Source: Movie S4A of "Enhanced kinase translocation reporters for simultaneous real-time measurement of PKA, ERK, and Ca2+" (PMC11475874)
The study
The authors build fluorescent kinase translocation reporters for PKA and ERK and test them in live cultured cells and sensory neurons. By design, the reporter shifts between nucleus and cytoplasm according to its phosphorylation, so it is read as a cytoplasm/nucleus intensity ratio.

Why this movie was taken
To follow both kinases in the same cells. HEK293 cells stably co-express ePKA-KTR1.2/tdTomato (PKA; red, probably the only channel shown), eERK-KTR1.2/emiRFP670 (ERK) and ER-mTagBFP2 (compartment marker). Drugs are added one after another and named on the frames: forskolin (Fsk, activates adenylate cyclase) at 3 min, EGF at 23 min, H89 (PKA inhibitor) at about 50 min, VX11e (ERK inhibitor) at about 75 min. Single panel, widefield, 20x objective, 37 °C, one frame per minute; printed clock 00:00:00 to 01:38:00. No scale bar visible.

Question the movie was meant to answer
Does the distribution of the reporter between nucleus and cytoplasm change after each addition, and if so how and how fast?

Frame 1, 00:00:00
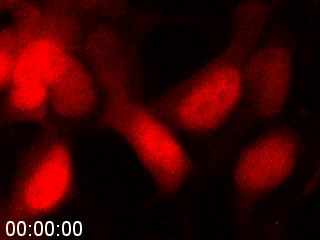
These HEK293 cells carry a PKA sensor, probably ePKA-KTR1.2/tdTomato, that shuttles continually through the nuclear pores. In kinase translocation reporters generally, phosphorylation weakens the nuclear import signal and favours export, while phosphatases reverse this, so the cytoplasm/nucleus ratio reflects the balance between kinase and phosphatase. Forskolin should make adenylate cyclase produce cAMP, which frees PKA's catalytic subunits to phosphorylate the reporter. EGF, acting through its receptor and the Ras–Raf–MEK cascade to ERK, will test whether the PKA sensor ignores ERK. H89 should then let phosphatases win, and VX11e should block ERK, which matters mainly for the companion ERK reporter in the same cells.

Before any drug, PKA activity appears low: most cells hold the reporter in smooth oval nuclei, surrounded by much dimmer cytoplasm that extends into tapered processes. The elongated central cell has more reporter in its cytoplasm than its neighbours, perhaps from higher basal PKA activity or simply a thicker cell body. Total brightness differs widely between cells, most likely reflecting expression level, so it says little about kinase activity. In the crowded cluster, cells overlap and the brightest nuclei look saturated, so the separate, moderately bright cells will give the clearest readout.

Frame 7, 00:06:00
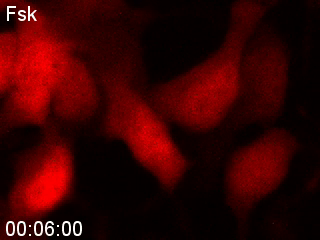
Forskolin has begun to activate PKA, and the cells are now moving the reporter out of their nuclei. The drug label first appears at 4 min, and nuclear enrichment is already slipping at 4–5 min; by 6 min the nucleus/cytoplasm ratio has dropped from about 2.4 to 1.5 in the cell beside the elongated central one. There the nucleus dims while the cytoplasm and long process brighten, so the nuclear border almost disappears. The lower right cell's nucleus also fades as its tapered process fills. This opposite change argues for redistribution rather than bleaching, although slight defocus could soften the borders.

Forskolin probably raises cAMP quickly, because the first loss comes within a minute or two of addition. The slower part is the continued fall, which would reflect entry of freed catalytic subunits into the nucleus and the time nuclear pores need to export reporter while re-import is weakened. Export is still incomplete: reporter has only approached equal levels in some cells, and the very bright lower left cell remains strongly nuclear, perhaps because of slower export, high expression or saturation masking early loss.

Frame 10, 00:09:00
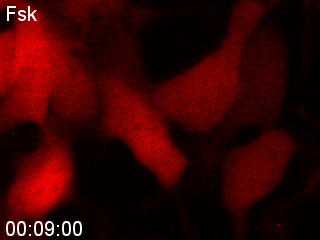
PKA activity still outweighs phosphatase activity, so the cells keep shifting reporter out of their nuclei, minute by minute and without reversal. By 8–9 min the elongated central cell, its neighbour with the long process and the lower right cell show almost no nuclear border. As their nuclei dim, cytoplasm at the cell ends and in the long process gains signal, which again favours redistribution over bleaching. The rounded nucleus at the edge of the cluster also fades into its surroundings.

The bright lower left cell is now clearly responding too: its nuclear peak weakens and spreads, though it remains the most nuclear. This fits a delayed or partly saturation-masked response better than a failure to activate PKA.

Most of these cells have reached near-equal levels, not obvious nuclear exclusion. Because widefield light sums through the thickest part of the cell, an even appearance could already hide a nuclear concentration below that of the cytoplasm.

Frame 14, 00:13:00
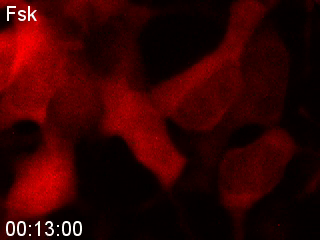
PKA activity has now tipped the reporter's balance past equal levels, and several cells hold less reporter in the nucleus than in the cytoplasm, the reverse of their resting state. In the neighbour with the long process, the nucleus begins to darken at about 11 min and by 13 min is a distinct dim oval rimmed by brighter cytoplasm. The lower right cell does the same, with reporter collecting at its tapered base and opposite end. This reversal of contrast cannot come from bleaching or refocusing alone, so the even stage at 9 min was a midpoint, not a plateau.

The cluster-edge nucleus is also darker than its surroundings, and a bright wedge, probably cytoplasm squeezed between nuclei, stands out nearby. The bright lower left cell is more even but still lags, while the elongated central cell shows no clear nuclear hole, perhaps because thick cytoplasm masks it. The continuing export suggests that cAMP and PKA activity remain high and phosphatases have not caught up.

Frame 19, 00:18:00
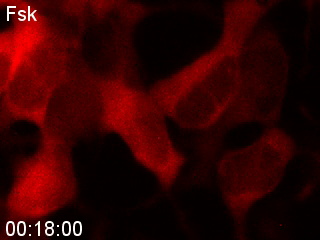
PKA still outpaces the phosphatases, and the late responders now join in, so nuclear depletion of the reporter becomes the common state. A cell in the left cluster, nearly even at 13 min, shows a dim oval nucleus ringed by brighter cytoplasm from about 15 min. The elongated central cell follows at 16–17 min, with a dim oval emerging along its lower half; its loss was gradual from the start, running two to three minutes behind its neighbour. The bright lower left cell shows no sharp nuclear hole yet, but its peak has moved off the nucleus into the thick cytoplasm on the outer side, and the nuclear side is now a little dimmer than that cytoplasm.

In the neighbour with the long process, the nucleus deepens into a sharply bounded dim oval, at about half the brightness of the surrounding cytoplasm, crossed by a thin bright line. This is probably cytoplasm in a fold of the nuclear envelope, revealed as the nucleus empties: the companion ERK-reporter recording of the same cells shows one continuous nucleus with a notch on that side. Slightly sharper focus may help define these borders.

The lower right cell changes little, so early responders may be nearing a new steady state of import and export. Nothing reverses, which argues for sustained PKA activity.

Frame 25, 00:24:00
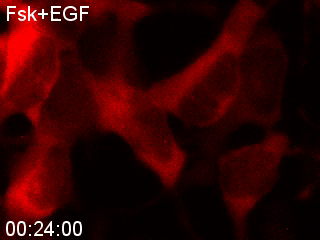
Forskolin-driven PKA activity holds through 23 min, and export continues slowly in the late responders while the early ones stay near steady state. In the elongated central cell, the dim nuclear oval becomes clearer in the lower half. The bright lower left cell, the last to respond, gathers signal toward its outer and lower edge. Its nucleus is recognisably depleted by 22 min, before EGF, and at 24 min stands out as a dim interior beside a bright cytoplasmic crescent.

EGF then coincides with an abrupt change within one minute: several cells shift or change outline, the wedge in the left cluster brightens, and the cell beside it gains a sharp edge. The central and lower left nuclei look suddenly darker, while nuclear borders soften in the neighbour with the long process and the lower right cell. EGF can trigger rapid cytoskeletal remodelling in other cells, but fluid addition or a focus change could also do this, so it is not evidence of altered PKA activity. Depleted nuclei do not refill, though one minute is too short to test whether the sensor ignores ERK.

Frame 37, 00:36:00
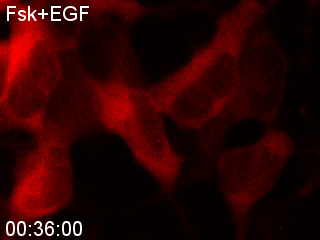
PKA activity still dominates 12 minutes after the EGF label appeared: the cells keep the reporter out of their nuclei, and no depleted nucleus refills. EGF did reach ERK, because in the companion recording of these same cells the ERK reporter, strongly nuclear throughout forskolin alone, starts leaving the nuclei at about 25–26 min and is near equal levels by 33 min in most of them. The PKA reporter therefore emptied while ERK was quiet, and ERK activation does not undo its response. This is still only a partial specificity test, because with forskolin export already near its limit, a small ERK-driven addition could go unseen.

The nuclear borders that softened at 24 min sharpen again by 34–36 min, favouring focus over a brief reporter shift. The elongated central cell now shows a longer, clearer dim nucleus. In the neighbour with the long process, a faint band again divides the nucleus into two dim lobes, consistent with a deep fold. The bright lower left cell keeps its peripheral crescent.

Cells in the left cluster also narrow the gap between them, mostly by 28–30 min, and the upper corner of the lower right cell rounds. EGF-driven cytoskeletal remodelling could contribute, as could ordinary motility.

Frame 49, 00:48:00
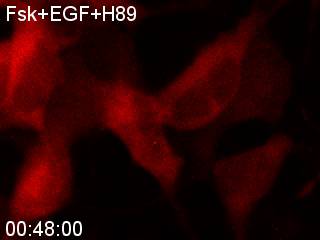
PKA is losing its hold on the sensor: H89 blocks its catalytic subunits even though forskolin, and probably high cAMP, remain, so phosphatases gain ground and nuclear import resumes. Depletion holds through 43 min; the printed label puts H89 at 44 min, earlier than the nominal 50. Nuclear contrast begins to fall at 44–46 min, and by 48 min the elongated central cell's dim oval has almost vanished. In the neighbour with the long process, the nucleus brightens from about half to three quarters of the cytoplasmic level as the surrounding cytoplasm dims. The bright lower left cell's crescent softens and its signal shifts inward, but its nuclear side is still dimmer, so refilling has only begun. Some blurring may exaggerate the loss of borders, but not explain this redistribution.

Reversal with EGF still present suggests PKA, rather than ERK, kept the reporter out. H89 also inhibits other kinases, including ROCK2 and RSK [PMC6391403], and in the companion recording the ERK reporter begins to return to some nuclei as well, so a broader effect is not excluded. The lower right cell's rounded corner also flattens into a taper, perhaps through such cytoskeletal effects.

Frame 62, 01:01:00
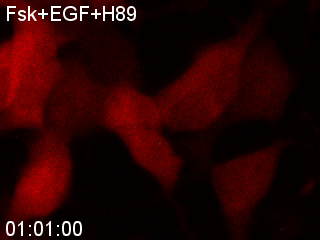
H89 keeps PKA suppressed despite the forskolin, so phosphatases and nuclear import continue to win and the reporter refills the nuclei. The elongated central cell and the lower right cell reach equal levels at about 53 min. The neighbour with the long process, the slowest to reverse, shows the process best: its dim oval fades gradually from 50 to 57 min and is nearly gone by 59–61 min, while its upper cytoplasm and process lose signal. The thin line dividing its nucleus disappears too, as expected if it was cytoplasm seen against an emptied nucleus.

In the left cluster, the bright wedge weakens as the adjoining nuclear area fills, and the nucleus at the cluster's edge becomes slightly brighter than its cytoplasm. The bright lower left cell's peak moves inward, and the dim cell at the far right gains central signal. The lower right cell draws its upper tip in steadily, losing about a fifth of its visible area since 48 min, so part of its change is retraction.

About 17 minutes after H89, most cells are at or just past equal levels, well short of their nuclear-rich resting state. Cells took about 9 to 15 minutes to even out after H89, against 5 to 12 after forskolin, so recovery is somewhat slower, perhaps because PKA inhibition is incomplete or dephosphorylation and import are limiting.

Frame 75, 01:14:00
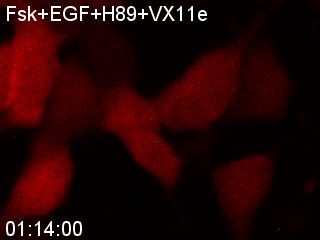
PKA output is settling into a new balance with phosphatase activity: H89 still blocks the kinase, and refilling of the nuclei slows well short of the resting state. The faint remaining nuclear contrast in the neighbour with the long process smooths out at equal levels. Other cells drift a little further: the nucleus at the edge of the left cluster climbs to about 1.4 times its cytoplasm, mostly by 68 min, the lower right cell becomes slightly centre-bright, and the bright lower left cell's peak moves further inward. Incomplete PKA inhibition under continued forskolin could explain the slowing, as could slow dephosphorylation.

VX11e is labelled from 69 min, earlier than the nominal 75. Five minutes later no nucleus shows a new step of refilling, so there is no sign yet that ERK was keeping the reporter out; near equal levels, such a shift should be easier to see than during full export.

Cells continue to retract gradually: the neighbour's upper end narrows, the lower right cell draws in the last of its tip, and the left cluster pulls its edge in. The lower right tip was almost fully withdrawn by 69 min, so this follows H89 and cannot be credited to VX11e. Reduced ROCK activity under H89 is a plausible cause, though not one shown here.

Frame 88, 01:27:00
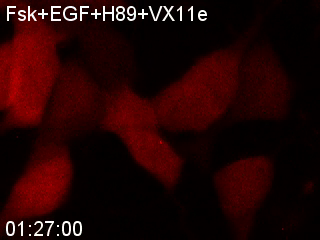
PKA and phosphatase activity stay close to the balance reached by 74 min, and adding VX11e does not visibly tip it. By 87 min, about 18 minutes after the VX11e label appeared, the elongated central cell and its neighbour with the long process still spread the reporter almost evenly, and the cell at the edge of the left cluster keeps its modest nuclear excess of about 1.5. The lower right cell stays slightly centre-bright and creeps up a little, but its earlier contraction has thickened it, so re-entry is uncertain. None rebuilds its bright resting nucleus.

This is a weak specificity test. In the companion recording of these cells, the ERK reporter was already returning to nuclei under H89, before VX11e, and shows no common further step after it; there was probably little ERK effect left for the inhibitor to remove. The incomplete recovery of the PKA reporter still fits residual PKA activity under forskolin, or slow dephosphorylation and import.

Cell outlines change little, so the retraction that began under H89 has nearly stopped, arguing against continuing collapse or cell death.

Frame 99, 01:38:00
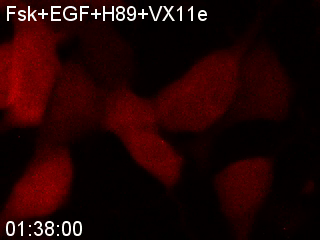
PKA and phosphatase activity remain balanced to the end of the movie, with no clear redistribution of the reporter over these 11 minutes. The elongated central cell and its neighbour with the long process stay nearly even, the lower right cell stays slightly centre-bright, and the cluster-edge cell holds its modest nuclear excess. The bright lower left cell's peak now lies over its nucleus, after a slow inward drift since H89. About 29 minutes after the VX11e label appeared, no cell has rebuilt its resting pattern, which gives no sign that ERK was holding the reporter out.

Across the movie, the sensor follows PKA: forskolin produces near-equal levels within about 5 to 12 minutes, depending on the cell, and then nuclear depletion, while H89 reverses this more slowly and only partly. EGF and VX11e leave no clear, lasting shift. Residual PKA activity under forskolin remains a likely reason for the incomplete recovery, but a slow phosphatase or import step is not excluded. Cell outlines hold steady, so gross cell damage is an unlikely cause.

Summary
These HEK293 cells shuttle the PKA reporter through nuclear pores, and its distribution reflects the balance between PKA and phosphatases. At rest (0 min) low PKA activity leaves most reporter in the nuclei, at roughly 2–3 times the cytoplasmic level in separate cells. Forskolin (labelled from 4 min) presumably raises cAMP and frees PKA's catalytic subunits. Phosphorylated reporter then leaves: nuclei begin to dim at 4–5 min, match the cytoplasm by about 9–10 min in early responders and 12–16 min in late ones, and fall to about half to two thirds of it. After EGF (24 min), the nuclei stay depleted through 43 min, as expected if PKA remains active. H89 (44 min) blocks PKA, so phosphatases gain ground and reporter re-enters, visibly by 46–48 min and to equal levels at about 53–61 min. A few cells regain a modest nuclear excess by about 70 min, but none returns to its resting pattern. VX11e (labelled from 69 min) is followed by no clear redistribution up to 98 min. Some cells retract gradually after H89.

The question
The movie answers clearly for forskolin and H89, partly for EGF, and hardly at all for VX11e. Forskolin reverses nuclear enrichment (compare 0 and 13 min), starting within one to two minutes and taking about 5–12 minutes to reach equal levels, depending on the cell. H89 partly reverses this, reaching equal levels in about 9–17 minutes (36 versus 61 min). EGF causes no refilling (36 min), although the companion recording of the same cells shows the ERK reporter leaving nuclei by 29–33 min; that reporter had stayed nuclear under forskolin alone, so the PKA reporter's export did not need ERK. However, EGF came when export was already near its limit, and in the companion recording the ERK reporter began returning under H89, before VX11e, so VX11e's lack of effect (68 versus 98 min) says little. Only a few cells are in view. EGF and VX11e given without forskolin and H89 would settle it.

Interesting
1. Recovery is somewhat slower than export and levels off well short of rest (61–98 min). Residual PKA activity, slow phosphatases or limited import could explain it. The pattern is fairly certain, its cause is not. Vary the H89 dose, wash out forskolin, or add a phosphatase inhibitor.

2. Cells respond at different times: the neighbour with the long process and the lower right cell reach equal levels at about 9–10 min, the elongated central cell at about 12 min and the bright lower left cell at about 15–16 min. Differences in cAMP, PKA or reporter level could cause this, though thick cytoplasm and saturation may mask part of the change; moderate confidence. Combine a cAMP sensor with confocal imaging and compare delay with expression.

3. The lower right cell withdraws its upper tip gradually from about 45 min, almost completely by 69 min, while the neighbour's process fades and narrows. The timing points to the H89 period, not to VX11e. It could be cytoskeletal retraction, perhaps through H89's inhibition of ROCK [PMC6391403], or partly reporter leaving thin regions; moderate confidence in the retraction, low in its cause. Use a membrane dye, drug-free controls, and a more selective PKA inhibitor alongside a ROCK inhibitor.

